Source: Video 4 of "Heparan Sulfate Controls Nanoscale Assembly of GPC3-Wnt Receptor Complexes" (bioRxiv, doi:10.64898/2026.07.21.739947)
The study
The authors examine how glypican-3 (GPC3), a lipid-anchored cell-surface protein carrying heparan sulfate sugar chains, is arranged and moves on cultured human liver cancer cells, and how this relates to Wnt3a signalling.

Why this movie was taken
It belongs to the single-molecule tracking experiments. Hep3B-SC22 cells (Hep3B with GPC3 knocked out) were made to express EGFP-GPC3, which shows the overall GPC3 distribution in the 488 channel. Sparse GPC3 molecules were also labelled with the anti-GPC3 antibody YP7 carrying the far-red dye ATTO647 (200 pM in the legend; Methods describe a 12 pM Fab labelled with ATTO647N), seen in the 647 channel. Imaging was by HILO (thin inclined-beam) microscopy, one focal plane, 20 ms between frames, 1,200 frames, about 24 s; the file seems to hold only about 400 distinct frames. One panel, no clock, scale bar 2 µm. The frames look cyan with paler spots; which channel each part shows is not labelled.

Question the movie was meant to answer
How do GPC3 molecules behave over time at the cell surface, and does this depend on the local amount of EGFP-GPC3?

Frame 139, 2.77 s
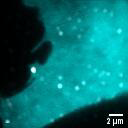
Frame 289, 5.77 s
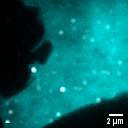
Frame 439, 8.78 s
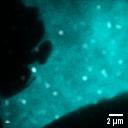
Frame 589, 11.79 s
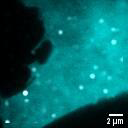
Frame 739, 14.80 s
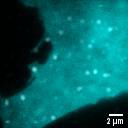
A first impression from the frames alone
A site in poor membrane is occupied, visibly left, and occupied again for over 10 s. Seen: a spot lies here at about 2.8–5.5 s, weak at first and bright by 4.8 s. At 5.77–6.16 s the signal is about 0.5 µm away, and the site shows no clear spot in the sheets from 6.86 to 8.90 s. A spot is back within about 0.2 µm of the old place at 9.58 s and sits there in almost every sheet until 20.81 s, gone by 21.25 s. Inference: unlike the lower-central sites, which go dark in place, this spot seems to step off before the site empties. Blinking alone explains that poorly. A trap that outlasts its occupant, such as a binding partner, endocytic structure, cortex-linked site or contact with the glass, would explain it. The notes did not single out this reuse. Caveat: the sheets are about 0.7 s apart, so the departing spot could be a different molecule.

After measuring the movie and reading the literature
A spot leaves; another later lights up there
On one liver cancer cell, a labelled surface protein lingered in a small area and drifted away, and about two and a half seconds after the area went dark an immobile spot switched on within roughly 50 nm of the old centre and stayed 11.5 seconds; this clear sequence was seen once, and it does not show one membrane trap used twice because the second spot was not seen to arrive by moving.

The tests that would prove a reusable trap, two-colour labelling and a GPC3-negative cell, cannot be run on these files, and the clear sequence was seen at one site in one cell.

GPC3 is held in the outer membrane leaflet by a lipid, so most copies should wander and stop briefly. The first reader thought one place in GPC3-poor membrane was used twice. The sequence is real. Whether it is one trap used twice is not shown.

In the 647 signal, a spot stayed near one point from about 2.2 to 5.5 s. It was faint, then up to four times brighter, and restless: it stepped about 0.5 µm away once and came back. At 5.5-5.6 s it left, moving about 0.5 µm over successive 40 ms samples, then paused and wandered. With the mover clear, the signal left behind was 0.1±4.2, against noise of 0.3±3.6 and an early amplitude of 42. That rules out the reader's own refutation, a fixed spot still present.

The site was then dark for about 2.5 s, apart from a ~0.1 s faint touch at its start. At 9.3 s a spot appeared and stayed 11.5 s, its mean ~47 nm from that of the first stay, without common drift. The site is EGFP-poor and has no EGFP cluster.

The second spot did not walk in: it switched on and off in place. It was immobile, whereas the first was confined but moving, even at equal brightness. A different, already immobile label becoming visible fits this; ATTO647N conjugates are known to stick, although the cells were washed four times. That cause is inferred, not seen.

The chance test is mixed. Over all 34 in-place dwells, 2 lay within 0.5 px of a left site (null 0.13, P=0.005). Counting only the 14 sharp, isolated onsets, 1 did (P=0.055), and nothing is above chance at 1.5 px (P=0.31). Of the 3 sites found automatically, only this one shows a clear departure; one flickers in place and one is faint with gaps. Video 2 has no matching case: 0 of 1 testable movies.

The paper reports switching between confined and free motion (Fig. 5A) and argues against sticking to immobile structures; I found no report of site reuse there or in the supplement. Stop-and-go motion of GPI-anchored proteins (PMC5691105) and lasting tetraspanin platforms (PMC4036545) are known. I give 65% to two unrelated events and 23% to a reused site (18% for its strong form, two different GPC3 molecules).

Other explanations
1. A lasting site (binding partner, cortex-linked, endocytic, contact with glass) holds GPC3 molecules in turn, the second dark when it arrived: about 23%. For: ~47 nm match; dwell sites are reused above chance in this movie (22 versus null 2.85, 97.5th percentile 6; 9 of the 22 after at least 2 s dark). Against: arrival never seen; the two stays differ in mobility; the excess is carried largely by dim flickering sites; sharp onsets alone are not above chance; not repeated in Video 2.
2. The same molecule went away, went dark and came back: about 6%. It was last traced, ambiguously, ~8-10 px away at frames 390-397, 1.4 s before onset; an unseen return is not excluded.
3. One emitter blinking in place throughout: about 3%. Against: visible departure with zero residual.
4. Out-of-plane arrival or vesicle delivery: about 3%, untested.
Glass sticking as such cannot be settled: 1,745 cell-free px held one dwell, versus 11.5 dwell segments per 1,000 px on the cell, many of them fragments of one track.

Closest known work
Nearest: PMC5691105 (opened, passages): GPI-anchored prion protein and Thy1 show repeated transient immobilisation for seconds within sites 3.5-24 nm wide. Same: a GPI-anchored protein stops and goes. Left as new: one GPC3 case in which a place left by a moving molecule later holds an immobile spot.
PMC4036545 (opened): review of CD9/CD81 tracking; molecules transiently trapped in lasting platforms, escaping within seconds. Same kind as the proposed trap. Differs: tetraspanins, platforms seen directly; GPI-anchored CD55 was not able to partition into them.
PMC3774629 (opened): ATTO647N conjugates give many immobile spots by non-specific binding; the key caution.
PMC8394669 (opened): trapping detected from a single track, including domains not visited by multiple trajectories.
PMC10170156 (opened, no match for the hotspot words): EGFR confined in tetraspanin nanodomains (abstract).
PMC13419504: the source preprint's PMC record (seen in search).

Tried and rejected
Came out against the trap reading: sharp isolated onsets matched left sites in only 1 of 14 (P=0.055 at 0.5 px, 0.31 at 1.5 px, 0.60 at 2.5 px); 2 of the 3 automatically found sites failed inspection; Video 2 gave no matching case; no EGFP cluster marks the site; mobility differs between stays.
Came out against my reading: the ~47 nm match; all-dwell matches above the null (P=0.005 at 0.5 px, P<0.005 at 1.5 px, P=0.045 at 2.5 px; with the earlier null lacking the dark gap, P=0.003, 0.007 and 0.117); overall dwell-site reuse above chance.
Limits: the site was picked before the chance test; the shifted-position null assumes spots could appear anywhere nearby. Cannot be run: identity of the second label, glass sticking under a cell.
Rejected: duplicate or spliced frames, stage drift, a leftover spot after departure. The first detector (zero time sigma) returned nothing and was replaced by per-frame LoG, which recovers the visible spots. The second-stay MSD failed on even frame numbers and was redone. Late faint detections at 1165-1195 are too weak to count (1 of 20 fitted).

